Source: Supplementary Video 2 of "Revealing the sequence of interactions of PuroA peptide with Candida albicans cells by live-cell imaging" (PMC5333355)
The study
The authors add PuroA, a synthetic tryptophan-rich antimicrobial peptide based on a wheat protein, to live Candida albicans yeast and use time-lapse confocal and fluorescence lifetime microscopy to follow where it goes and how it affects single cells.

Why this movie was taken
It follows peptide location and membrane integrity together. Yeast sit on poly-L-lysine-coated coverglass. FITC-labelled PuroA (green, 8 µg/mL, a dose chosen to slow the process to minutes) and propidium iodide (PI, red) are both added at t = 0. PI cannot cross an intact membrane; it enters compromised cells, binds nucleic acids and fluoresces strongly. One merged panel: green, red and transmitted light (called phase contrast in the legend, DIC in the methods); yellow means green and red overlap. Confocal, 100x oil objective, one imaging cycle every 30 s, about 70 min. No scale bar or clock is visible in the two frames checked; the first is black. Several cells are in view, and which one the authors analysed is not marked there.

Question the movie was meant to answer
Where and when do the peptide and PI signals appear in the cells, and does cell appearance or size change?

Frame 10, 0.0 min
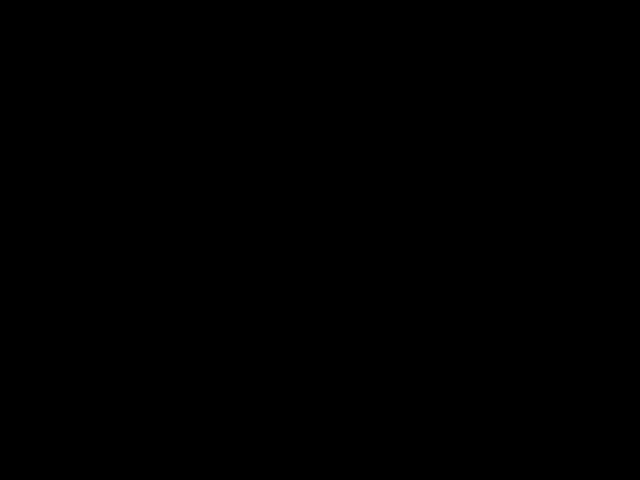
Candida albicans yeast are walled cells: a mannoprotein, β-glucan and chitin wall surrounds an ergosterol-containing plasma membrane, which holds the ion gradients and turgor of a living cell and encloses nucleus, vacuole and RNA-rich cytoplasm. PuroA carries positive charge and several tryptophans, so it should be drawn to the anionic cell surface and then settle at the lipid interface of the membrane. From there it could be taken up by endocytosis, slip across, or open the bilayer, and peptides of this class can bind nucleic acids once inside.

The experiment sets two reporters against each other. FITC-PuroA shows where the peptide is, whereas PI reports when the membrane fails, because it lights up only after reaching nucleic acids. If peptide enters well before PI, entry does not need gross permeabilisation; if both enter together, a breach is the likelier route. Transmitted light will show whether cells shrink or lose internal structure as turgor falls.

The cells' present state cannot be read: this frame is black even in transmitted light, which should show yeast whether or not they are labelled. It is therefore a blank frame, not evidence that peptide is unbound or membranes intact, and the baseline must come from the first frame with cells.

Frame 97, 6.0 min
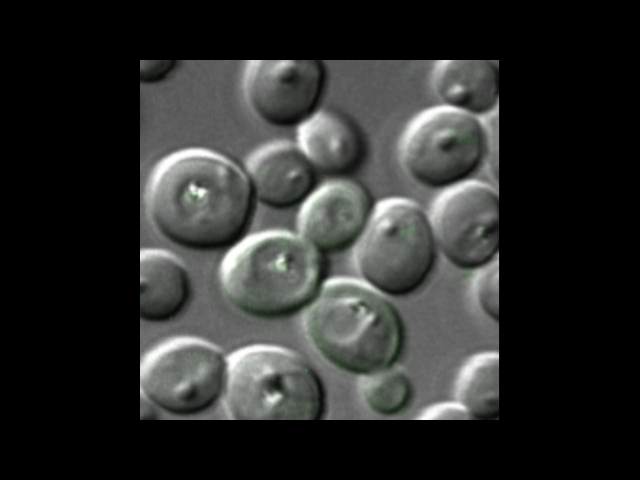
PuroA reaches the cell surface within the first minute and binds four touching yeast: a small round cell, a large oval cell and the next large cell with a smaller, probably daughter, cell at its pole. The first picture of them carries no fluorescence at all, so it gives their shape but not a label baseline. By 1 min FITC-PuroA outlines their envelopes; after about 3 min the rims hold nearly steady to 6 min. At this resolution, wall and plasma membrane cannot be separated.

The chain starts almost alone. Most of the crowd drifts in or settles around it after dosing, and these newcomers carry hardly any rim. Uneven binding may reflect wall composition or growth state, but the attached chain could also have met fresher peptide than late arrivals did.

No PI appears, so nothing suggests gross permeabilisation. The cells stay plump, and the large vacuoles remain distinct. Refractile granules, probably polyphosphate, shift inside them, as expected from Brownian motion in a fluid lumen. Specks of FITC-channel signal near these granules also occur in rimless cells, so they could be autofluorescence or scattered light.

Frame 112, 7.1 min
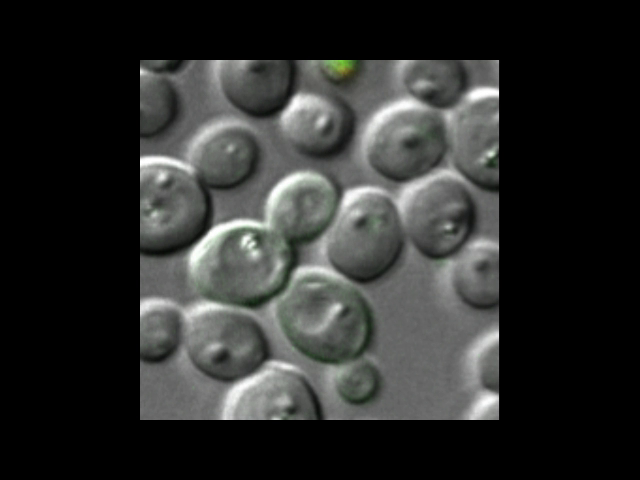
Peptide stays at the envelope of the cells already binding it, and their membranes still hold. FITC-PuroA outlines the small round cell, the large oval cell touching it, and the next large cell with its smaller partner. These rims gain at most slightly, with no PI inside. Granules still wander within the large cell's vacuole, so its lumen remains fluid and enclosed, and neither cell shows shrinkage.

The population nevertheless includes a cell that has lost its barrier. At the field's upper edge, a partly visible yeast carries strong FITC-PuroA with overlapping PI. Peptide has accumulated heavily and PI has reached nucleic acids, probably because the plasma membrane is breached. This cell was not permeabilised in view: the attached-looking cluster shifts the other way, so it probably floated in. Whether peptide killed it, or it was already dead and simply soaked up both dyes, cannot be told, nor which signal came first.

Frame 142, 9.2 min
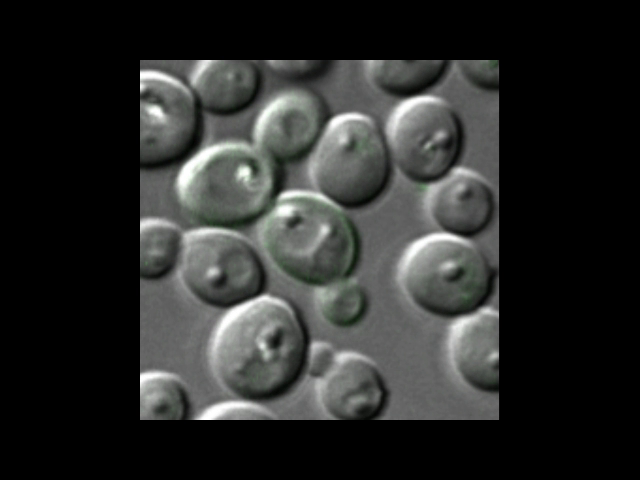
PuroA binding has stalled at the surface, and the cells carrying it still keep their barrier. FITC-PuroA outlines the same small round cell, large oval neighbour, and next large cell with its smaller partner, with no clear gain over these two minutes and no PI inside. The faint haze across the two smaller cells is too weak to separate uptake from rim signal above or below focus. Binding without breach is what a slow dose should give if peptide must accumulate before disrupting the membrane, though this frame cannot show that such a threshold exists.

Granules keep changing position in the large oval cell's vacuole and the next large cell's, so those lumens remain fluid and enclosed, and neither cell shrinks. A budded-looking pair now in view has almost no labelled rim, so budding alone does not explain who binds. The PI-positive yeast left view as the whole field shifted toward that edge, so its fate is unknown.

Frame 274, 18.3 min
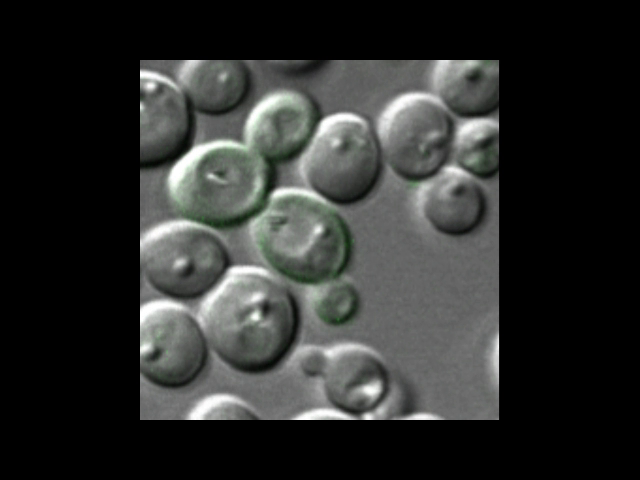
PuroA loading resumes on the same yeast after a pause, while their membranes keep PI out. Between about 13 and 17 min FITC-PuroA at the rims of the large oval cell and the next large cell rises by roughly a third, with the background between cells unchanged. Haze is also clearer in the small round cell, the small partner and the peripheral cytoplasm beside the large oval cell's vacuole. That could be early uptake that leaves the vacuole out, but label above or below focus would look similar.

Neither large cell shrinks, and granules keep roaming their vacuoles, so gross volume loss has not begun. Most neighbours remain almost unlabelled, even those beside the chain for more than ten minutes. Intrinsic cell differences could explain this, but the neighbours settled after dosing and may have met less free peptide.

A small, strongly FITC-PuroA-positive body, about the size of the bud, came and went at the upper edge, with PI confined to one part of it. It may be the earlier compromised cell, and its changing overlap could simply reflect rotation or focus.

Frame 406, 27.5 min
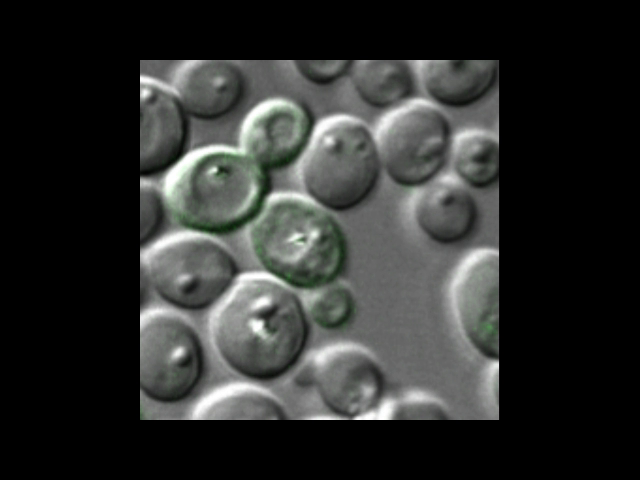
PuroA still sits mainly at the envelopes of the same yeast, and their membranes still exclude PI after 27 min. FITC-PuroA at the rims of the small round cell, the large oval cell and the next large cell with its partner gains little beyond the flicker between frames. Label beside the large oval cell's vacuole persists while the lumen stays nearly clear, which fits slight cytoplasmic uptake but could still be membrane signal from other depths.

The next large cell's cytoplasm, between its vacuole and the smaller partner, has been turning coarse and lumpy since about 20 min, and the texture keeps strengthening. This could be an internal response before breach, such as vesicle build-up or organelle swelling, though a slow focus change could contribute. Granules keep roaming inside both large vacuoles, so those compartments remain fluid and enclosed, and neither cell shrinks.

Two yeast with patchy FITC-PuroA across their bodies drifted in near 26 min; one has gone and the other is leaving. Neither shows clear PI, so internal peptide without gross permeabilisation is possible, but surface patches could look the same. Their earlier history is unseen.

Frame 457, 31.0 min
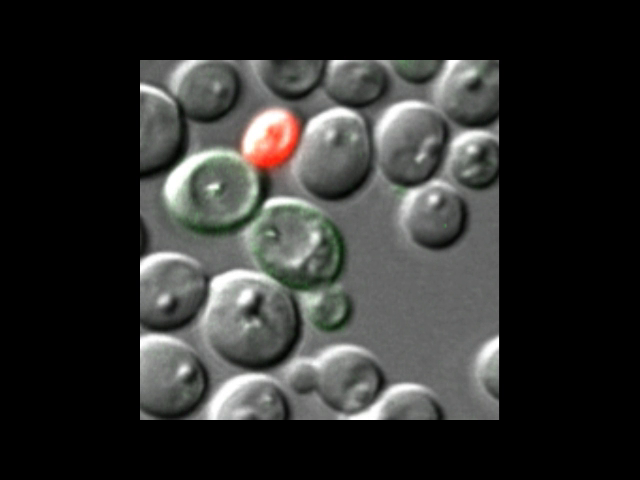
The small round cell's membrane fails abruptly after almost half an hour of peptide binding. It still excludes PI at 29.9 min; at 30.5 min PI appears around its vacuole, strongest on the side toward the large oval cell, and by 31.0 min it fills the cell brightly. PI has probably crossed a breached plasma membrane and bound cytoplasmic RNA and then nuclear DNA. The lopsided start could mark a local breach, or simply where RNA-rich cytoplasm is thickest.

The cell shrinks visibly as PI first appears, by about a sixth in width, as expected if turgor collapses and solutes and water escape. Peptide clearly bound the envelope first, but no strong internal FITC-PuroA or overlap accompanies the PI; faint label could be masked by its brightness. So here breach preceded any bulk peptide entry.

The large oval cell and the next large cell with its partner, labelled just as early, keep their rims, volume and PI exclusion, so failure is cell by cell. The coarse cytoplasm in the next large cell persists and is now more marked, so it was not a passing arrangement of vacuolar granules; whether it foreshadows failure cannot yet be told.

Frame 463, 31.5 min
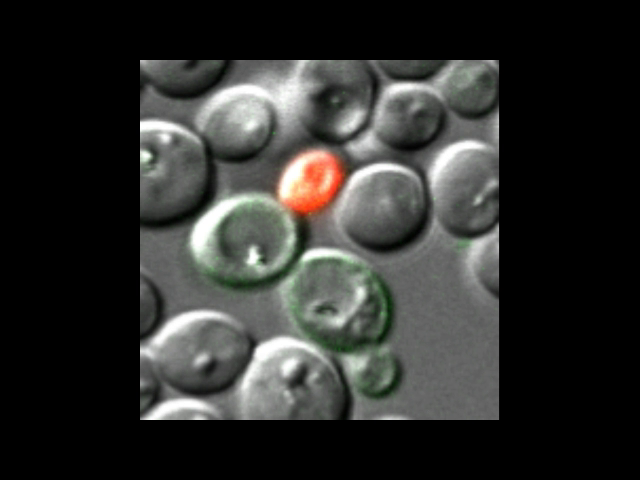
PuroA is now starting to enter the small round cell, about a minute after PI first appeared there. Its PI-filled body, almost pure PI at 31.0 min, now carries overlapping FITC-PuroA, clearest in the cytoplasm on the side toward the large oval cell, where PI began. The round compartment inside, probably the vacuole, shows less overlap. Peptide is probably passing through the breached membrane and binding anionic targets such as RNA, extending the breach-first order from 31.0 min. Bleed-through from bright PI could mimic this, but the large cells' FITC-PuroA rims have not brightened similarly, so a general gain in detection is unlikely.

The cell has not swelled again: its neighbours look enlarged in proportion, so the magnification has changed.

The touching large oval cell and the next large cell with its partner still exclude PI and keep their rims. Granules have moved again within both large vacuoles, whose lumens therefore remain fluid.

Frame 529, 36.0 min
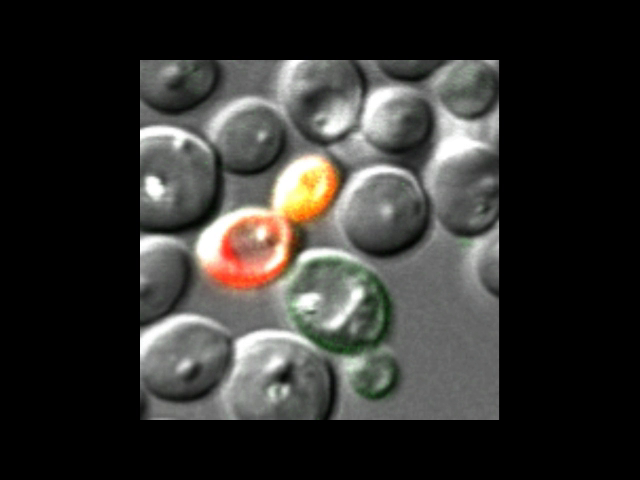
The large oval cell's membrane has now failed, repeating the start of the small round cell's sequence: surface peptide, then breach with shrinkage. It excluded PI until about 34.5 min; by 35.1 min it had visibly shrunk and PI appeared in cytoplasm on the side away from the small cell, and by 36.0 min PI fills the cytoplasm. Its FITC-PuroA rim rose only modestly in the preceding minutes, so failure may follow a local threshold or slow membrane weakening. The far-side start argues against damage spreading through contact with the small cell. PI spares most of the vacuole, because the tonoplast still holds or the lumen offers little nucleic acid. The bright patch beside it may be the nucleus.

The small cell has meanwhile gained FITC-PuroA steadily, far more slowly than PI flooded it, as expected for a bulkier, membrane-binding peptide. The oval cell is PI-bright with little overlap, which makes bleed-through less likely.

The next large cell and its partner still exclude PI, and the large cell's coarse cytoplasm persists.

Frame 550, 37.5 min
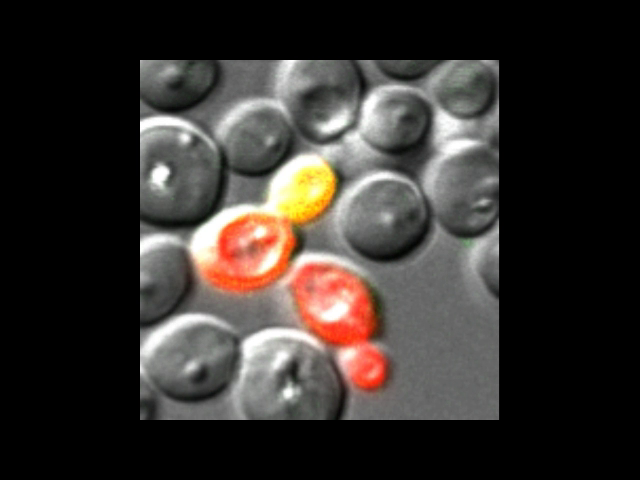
The last clearly peptide-rimmed cell loses its barrier, and its smaller partner follows within one imaging interval. At 36.5 min faint PI already lies in the mother's cytoplasm along one flank, between vacuole and envelope, while the bud shows none and neither has shrunk; by 37.0 min both are filled with PI and visibly smaller. This order suggests that the mother breached first and that a bud still sharing its cytoplasm was flooded and depressurised through the neck, though a second breach in the bud remains possible. The flank lies in the cytoplasm that had turned coarse beforehand. The mother's large clear vacuole is replaced by PI signal across most of the body, so it has probably collapsed or ruptured. Little internal FITC-PuroA accompanies the PI, repeating breach before bulk peptide entry.

In the large oval cell, PI now covers much of the formerly clear vacuole, suggesting delayed tonoplast failure, or cytoplasm moving over it. FITC-PuroA overlap is growing at this cell's periphery, about two minutes after PI arrived, while the small round cell keeps loading peptide. Neighbours without clear rims remain plump and PI-free, so in this field the cells that fail are those with surface peptide.

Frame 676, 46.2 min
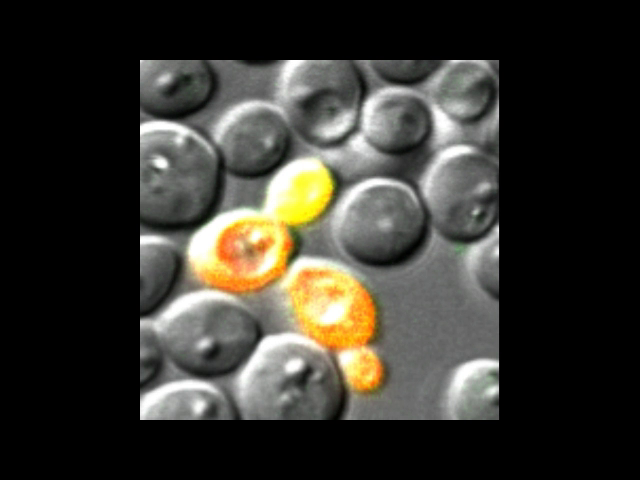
PuroA is now filling the cells whose membranes have already failed, and no further cell in view fails. The mother cell and its bud, almost pure PI at 37.5 min, gain overlapping FITC-PuroA gradually over nine minutes, whereas PI flooded both within 30 s. The bud starts slightly behind but has caught up with the mother by about 41 min. Peptide entry therefore seems slowed by its size and by binding on the way in, probably to membranes, RNA and other anionic material. Bleed-through should have appeared with the PI flood, so this delayed rise argues against it.

The large oval cell loads peptide mainly in its peripheral cytoplasm; the former vacuole region still shows PI with less peptide, perhaps because the tonoplast remnant slows it or few binding sites lie there. The small round cell, breached first, has the most even and strongest overlap. Most volume was lost at the breach: the three larger cells barely narrow afterwards, while the bud narrows by about a further tenth.

Rimless neighbours stay plump and PI-free, with granules still moving in some vacuoles, so released contents have not visibly harmed them.

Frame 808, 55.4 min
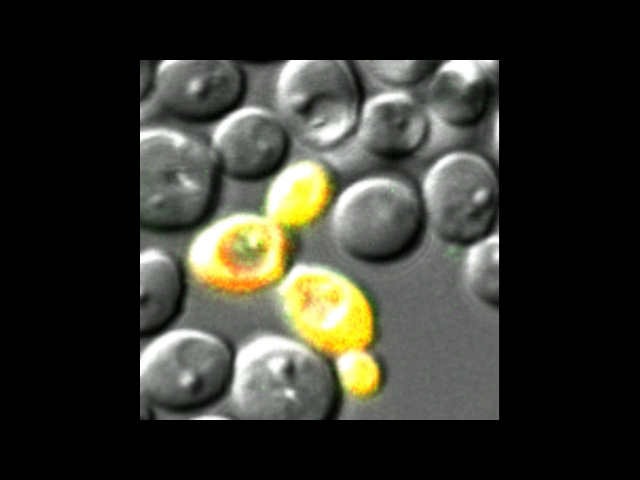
PuroA keeps filling the breached cells, most clearly the mother and its bud, whose FITC-PuroA overlap rises steadily and together over these nine minutes. Their matched pace fits compartments with similar binding capacity and leak, and perhaps still in contact through the neck. The small round cell changes little, either because its sites are nearly occupied or because the display is saturated.

The large oval cell's former vacuole now shows FITC-PuroA around its central granules, while PI there fades but persists in the surrounding cytoplasm. Peptide has probably crossed a failing tonoplast and bound anionic polyphosphate; PI may be losing targets as RNA degrades or disperses, though a focus shift could contribute. The remaining structure suggests the vacuole is not wholly dismantled.

The dead cells look slightly smaller, but so do intact neighbours, so focus drift is as likely as further water loss. Rimless neighbours stay plump and exclude PI, and granules still move in several vacuoles, so nearly an hour in the same dish has not visibly breached them.

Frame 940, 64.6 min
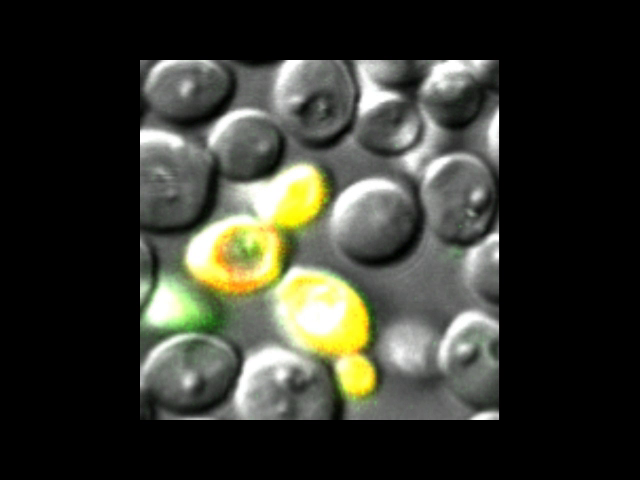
PuroA goes on equilibrating into the breached cells, now slowly. The mother cell loses most of its PI-dominant patches as FITC-PuroA overlap evens out, and its bud is already nearly uniform; most accessible binding sites may be filling, though both signals now approach the display limit. The large oval cell lags: PI still dominates beside its former vacuole and along one edge, while peptide stays around the central granules. That persistence fits stable polyphosphate binding and a vacuole remnant that still slows mixing. Drifting yeast above focus brighten the transmitted light over the mother and small round cell, so their whiter areas are not peptide gain.

A strongly FITC-PuroA-positive body, probably a yeast above focus, drifts in past the edge cell and lodges beside the large oval cell by 60 min. Weak PI accompanies its peptide, so it may be an already compromised cell, though its blur and the oval cell's glow limit that reading.

A newcomer settles near the bud with faint FITC-PuroA over its body and no PI, so late arrivals can still bind some peptide. Rimless neighbours remain plump and PI-free, and granules still move in some vacuoles.

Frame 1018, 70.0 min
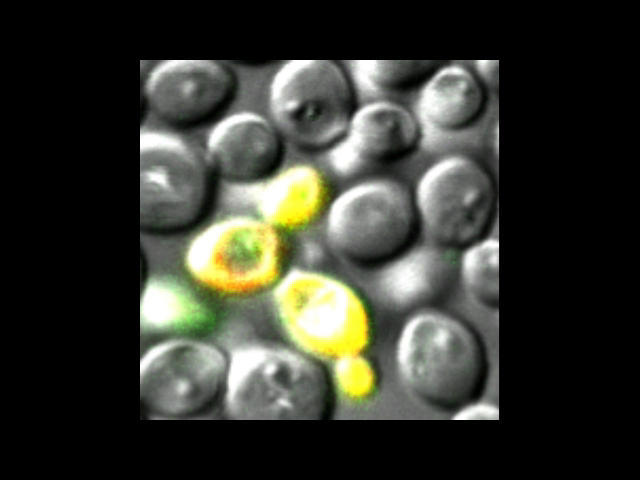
The breached yeast look near a plateau, with PuroA still bound inside them and PI slowly losing ground in places; because both signals are close to the display limit in the mother, bud and small round cell, a slow further rise could be hidden. The mother cell develops a small pocket near the pole opposite its bud from about 66 min, where PI is weak and some FITC-PuroA remains; the small round cell shows a fainter, similar patch by the end. RNA may be degrading or leaking there, or a vacuole remnant may be coming into focus. The large oval cell keeps peptide around its central granules and PI along its edge, so mixing is still incomplete half an hour after breach.

None of these cells regains its barrier. The small cell and bud look up to a quarter narrower than just after breach, but intact neighbours also look about a tenth narrower, so slow shrinkage and focus drift are mixed. Rimless neighbours stay plump and PI-free, so only yeast with clear peptide rims were seen to fail. In those cells the order was surface binding, abrupt breach with PI entry and shrinkage, then gradual bulk peptide entry; faint earlier uptake remains possible. Why the others bound so little is not resolved here.

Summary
PuroA, probably drawn to the anionic surface of *Candida*, collects at the wall and plasma membrane until the membrane fails and its barrier and turgor are lost. Within the first minute FITC-PuroA faintly outlined a small round yeast, a touching large oval yeast, and a mother with its attached bud. Rims paused from about 3 to 13 min, then strengthened by half or more before failure, while PI stayed out and vacuolar granules kept moving. The mother's cytoplasm turned coarse from about 20 min.

Failure was abrupt and cell by cell: PI entered the small round cell at 30.5 min, the oval cell at 35.1 min, and the mother faintly at 36.5 min, filling mother and bud by 37.0 min. Each cell shrank as PI arrived or flooded it, the larger ones by about a sixth in width, consistent with turgor loss. Bulk peptide followed over minutes, probably slowed by its size and by binding to membranes and nucleic acids; PuroA binds DNA in vitro (PMC3788796). The oval cell's vacuole region filled late and incompletely. Neighbours without clear rims stayed plump and PI-free.

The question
The movie answers this partly: clearly for order and timing, less so for location and size. FITC-PuroA appears first at the envelope, within a minute, with PI still excluded. PI then fills the small round cell by 31.0 min, and overlapping FITC-PuroA begins at 31.5 min. The other failing cells repeat this order, and 46.2 and 70.0 min show peptide accumulating inside. This differs from histatin 5, where peptide and PI entered *Candida* together at one site, with volume loss in under a minute (PMC2568956). Cells shrink mainly at breach; later narrowing cannot be separated from focus drift. Magnification changes near 31.5 min and there is no scale bar. Wall and membrane are not resolved, the first cell image lacks fluorescence, late signals reach the display limit, and faint uptake before breach remains possible. PI could also quench FITC by energy transfer, delaying its apparent entry.

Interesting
1. Susceptibility is clustered. The four failing cells form a touching chain that was in place at dosing, whereas most neighbours settled around it afterwards. The chain may be clonal relatives sharing a wall or growth state, or may have met more free peptide early. The pattern is clear, the cause a guess. Dosing a fully attached, washed field and staining mannan, chitin and surface charge beforehand would separate these.

2. Faint PI appeared in the mother one frame before the bud, then both flooded and shrank within 30 s, so the bud may have shared cytoplasm and failed through its mother. Confidence is moderate, since the early signal is weak and a second breach could coincide; in companion Movie S1 a bud instead fills with peptide before its mother. Subsecond imaging with a septum marker, and photobleaching across the neck, would test it.

3. The oval cell's vacuole region resisted mixing: PI spared most of it at 36.0 min, and peptide surrounded its granules by 55.4 min. The tonoplast may outlast the plasma membrane, with PuroA then binding polyphosphate. Confidence is low, because this is one cell and focus shifts. A tonoplast marker, polyphosphate staining and a polyphosphate-deficient *vtc4* mutant would test it.

